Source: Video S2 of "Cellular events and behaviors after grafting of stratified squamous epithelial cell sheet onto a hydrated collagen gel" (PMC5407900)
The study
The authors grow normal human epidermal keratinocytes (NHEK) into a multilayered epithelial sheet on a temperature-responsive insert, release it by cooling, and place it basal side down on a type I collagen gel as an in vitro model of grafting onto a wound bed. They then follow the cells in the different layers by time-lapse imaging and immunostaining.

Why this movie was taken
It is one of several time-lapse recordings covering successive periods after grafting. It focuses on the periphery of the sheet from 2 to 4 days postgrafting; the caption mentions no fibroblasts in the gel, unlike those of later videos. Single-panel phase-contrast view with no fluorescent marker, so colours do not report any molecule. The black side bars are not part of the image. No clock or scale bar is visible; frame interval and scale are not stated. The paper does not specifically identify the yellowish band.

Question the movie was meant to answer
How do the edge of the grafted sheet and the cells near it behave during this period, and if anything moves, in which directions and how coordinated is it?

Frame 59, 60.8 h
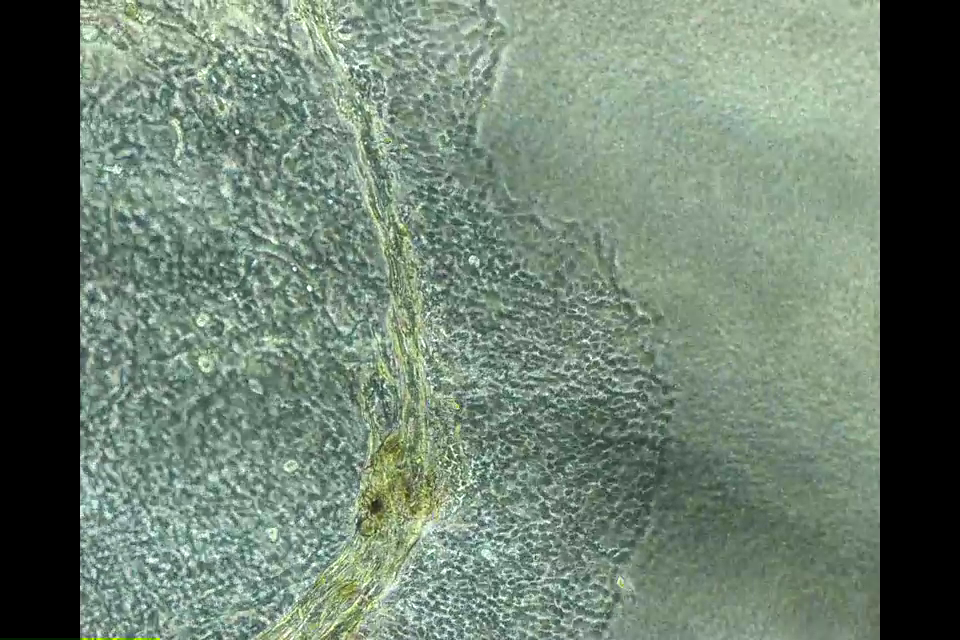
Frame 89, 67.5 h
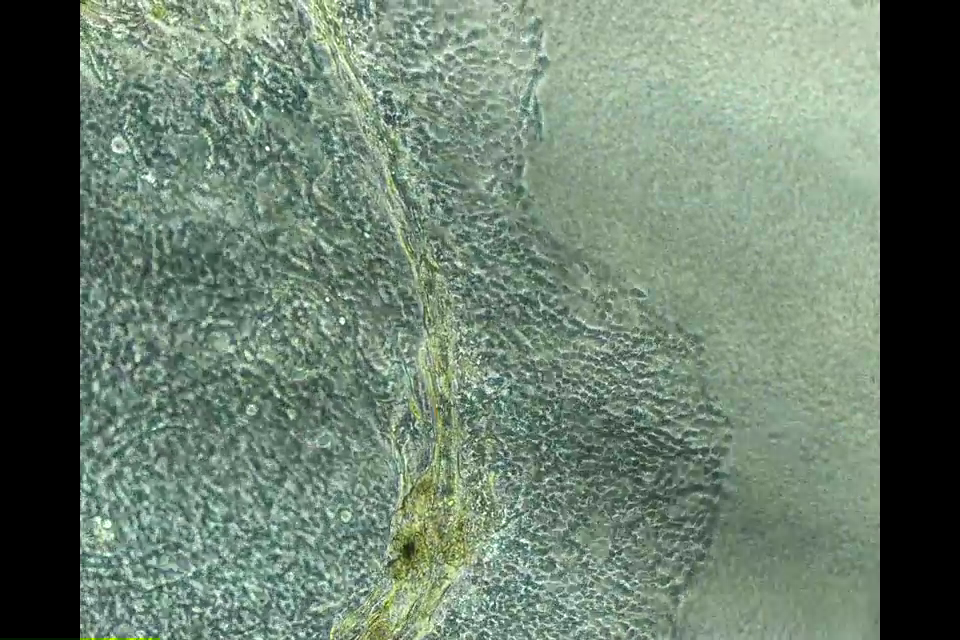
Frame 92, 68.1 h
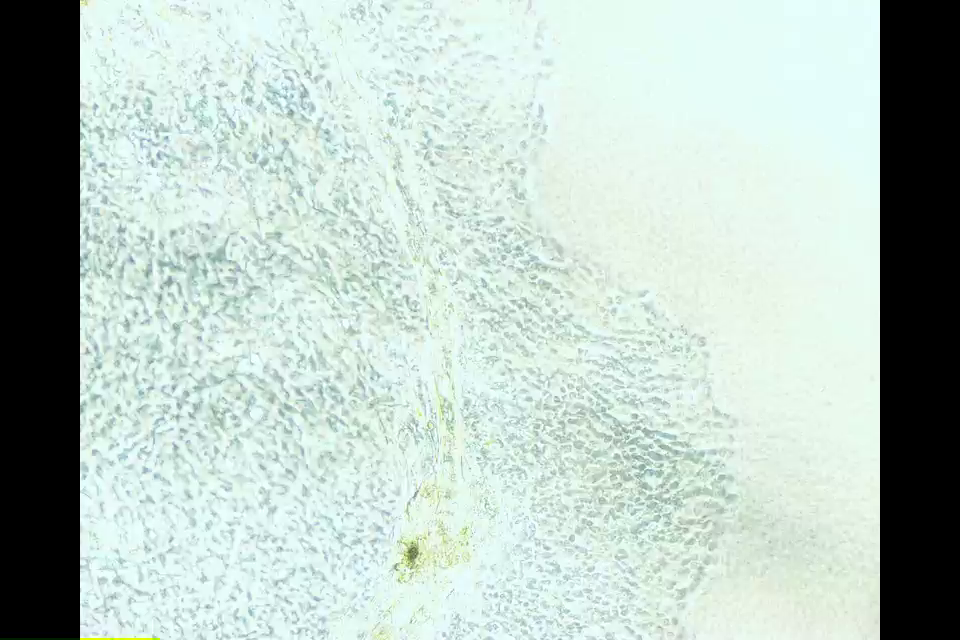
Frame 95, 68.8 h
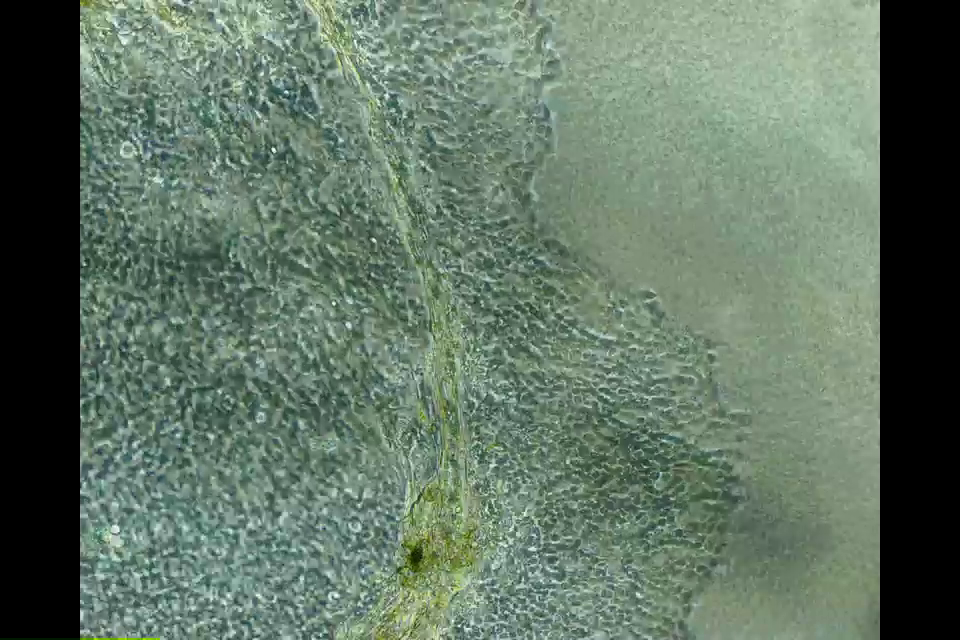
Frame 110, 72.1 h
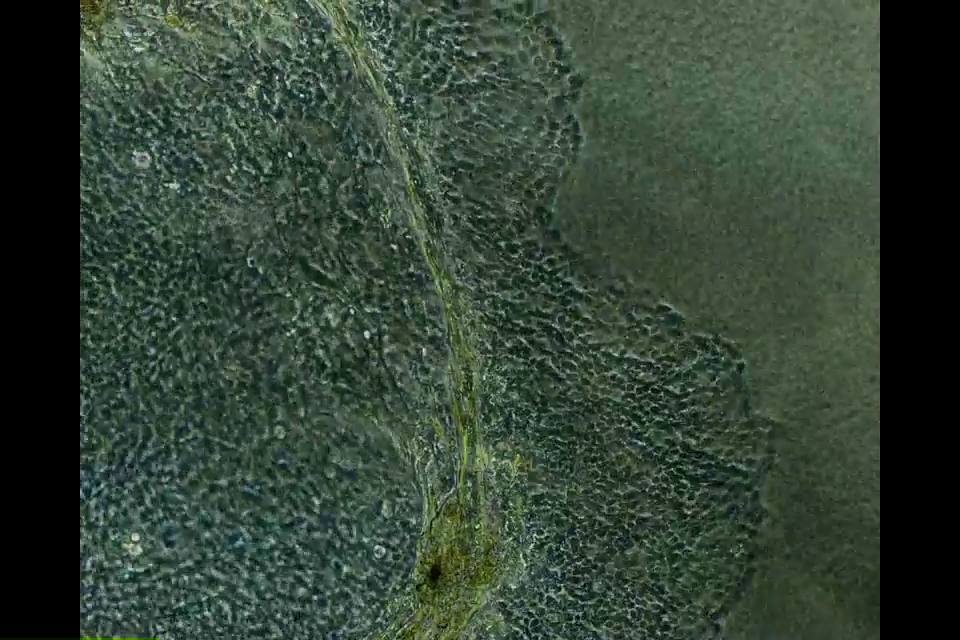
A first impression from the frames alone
Interior cells lose, regain and again lose their along-margin motion while still moving outward. Seen: two independent landmarks agree. Their along-margin motion is strong before about 60 h, nearly zero at about 64-67 h, recovers to a maximum at roughly 74-80 h, and for the ring cell is near zero again by about 85-87 h. Outward motion continues throughout and weakens late. The notes record a turn at 67.5 h and exceptions later, but not this rise and fall over roughly 20 h. The knot shows no such rebound; its along-margin motion simply declines. Inference: heading inside the graft may oscillate, or cells may cross a slowly moving vortex pattern. Slow velocity oscillation in dense epithelial sheets is established for other cell systems. One apparent cycle cannot show periodicity, and a disturbance near 68 h could have triggered the recovery.

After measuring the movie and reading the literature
A turn in cell heading sweeps outward
In one grafted skin-cell sheet, sideways drift along the edge died away and came back about ten hours later, and this pause was seen first inside the sheet and later nearer its free edge, shifting about three times faster than the cells moved.

This rests on one graft and one event, so periodicity and cause cannot be tested.

The first reader saw two landmarks inside the graft lose their motion along the edge, regain it and, for one, lose it again while still moving outward. Measurement confirms this and shows it belongs to a larger event.

Image correlation over ~74 distinct images gave tissue velocity, with nearly stationary gel. In the upper interior, along-edge motion falls from 4.4 px per 0.66 h step to 0.3 at 68 h, returns to 3.1 at 78.6 h, then declines to 1.3. The ring cell goes 0.3, 3.2 and below 1 at 65, 79 and 85-87 h; tissue beside the speck falls and rises but has not fallen again by 86.5 h. The loss and rebound occur in 45 of 45 inner tracks and 72 of 110 overall. Of the 38 failures, 23 were lost early, but 15 near the lower or outer edge were followed to at least 87 h and lack it. The rebound survives projection on the rotating band. After about 85 h outward motion reverses in part of the interior.

The timing is ordered: 65 h at the inner upper corner, about 70-75 h in mid-field, 77-81 h further out and down. The pause shifts at 30 px/h while tissue moves at 9. Using the scale bar of Figure 4B I estimate about 80 against 23 micrometres per hour; that conversion is inference. The order argues against a trigger at 68 h, and the speed shows that cells do not simply carry the pattern. The knot is no contrast, because the turn arrives as it leaves view.

The best description is one transient turn of heading that appears in the interior first and weakens near the edge. The second decline is regional, so this is not a shown oscillation. The moving front may be a phase pattern of a larger flow or rotation whose source is out of view.

None of three other time-lapses shows the same front. Videos S4 and S6 have weaker, smoother turns that come earlier on the inner side and could include rotation; S1 has none.

The paper says cells and the whole sheet move back and forth in differently directed clusters, and its Video S3 displays the slow patch and turned arrows. I found no rebound, time course or propagation described. The nearest work opened reports waves running backward from the free edge. What remains new is the direction, in one stratified graft.

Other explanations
1. Handling or refocus near 68 h caused the rebound. For: overexposed frame 92; detail rises between frames 95 and 104. Against: dy fell smoothly from ~57 h, and trough times run 65-81 h by position. 0.05.
2. Stage drift. Against: gel at most ~0.5 px/step while tissue dy changes by over 4. 0.01.
3. Cells crossing a fixed or tissue-carried flow pattern. Against: fixed places show the same fall and rise; 30 against 9 px/h. 0.05. A moving vortex or shear pattern is not excluded (fitted rotation +0.006/h at 62-66 h, -0.016/h at 79 h) and may be the same thing in other words.
4. Slow whole-graft rotation or translation beyond the field. For: smooth, millimetre-wide motion; rotation plus translation could mimic the lags in S4. Against in this movie: a narrow trough moving in space, not a linear gradient. Not testable without a wider field. 0.15.
5. Sustained oscillation. At most one and a half swings, the second regional; the speck patch had not lost its motion again by 86.5 h. 0.12.
6. Choice of axis. Against: rebound persists on the rotating band axis, though that tilt measurement is noisy. 0.03.

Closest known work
Nearest opened: PMC5990758 (passages). Same: tissue-scale velocity waves in non-dividing expanding monolayers, with wave speed above cell speed. Differs: waves run backward from the front, ~2 h period over more than 10 periods, in speed along the migration axis. It also cites low-frequency modes and global rotation reversals in confined monolayers.
PMC4109844 (passages): waves of coordination and directionality, also backward from the wound edge. Same kind of wave in directionality, opposite direction.
PMC6131553 (passages): HaCaT sheets coordinated over millimetres without an edge; no outward-travelling turn in the passages read.
PMC7075903 (not opened; abstract opening only): swirl-like velocity correlations from elastic modes.
Left as new: one ~10-20 h turn of heading, shifting from interior to edge, in a stratified graft. Six searches of titles and abstracts found no such report; that is a limited search.

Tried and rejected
The first PIV script returned nothing; replaced by an FFT version. Whole-series lag correlation fitted poorly here (R2 0.34) and in S6 (0.25, lags at the search limit); trough times were used instead. Its S4 value (133 px/h, R2 0.76) used whole-pixel shifts and is not relied on. The speck seed fell on tissue beside the speck. The knot cannot serve as a negative control: the turn reaches its neighbourhood at about 80 h as it leaves the field. A 68 h trigger was rejected by the spread of trough times. Not run: tests with a wider field, more grafts, traction or density.

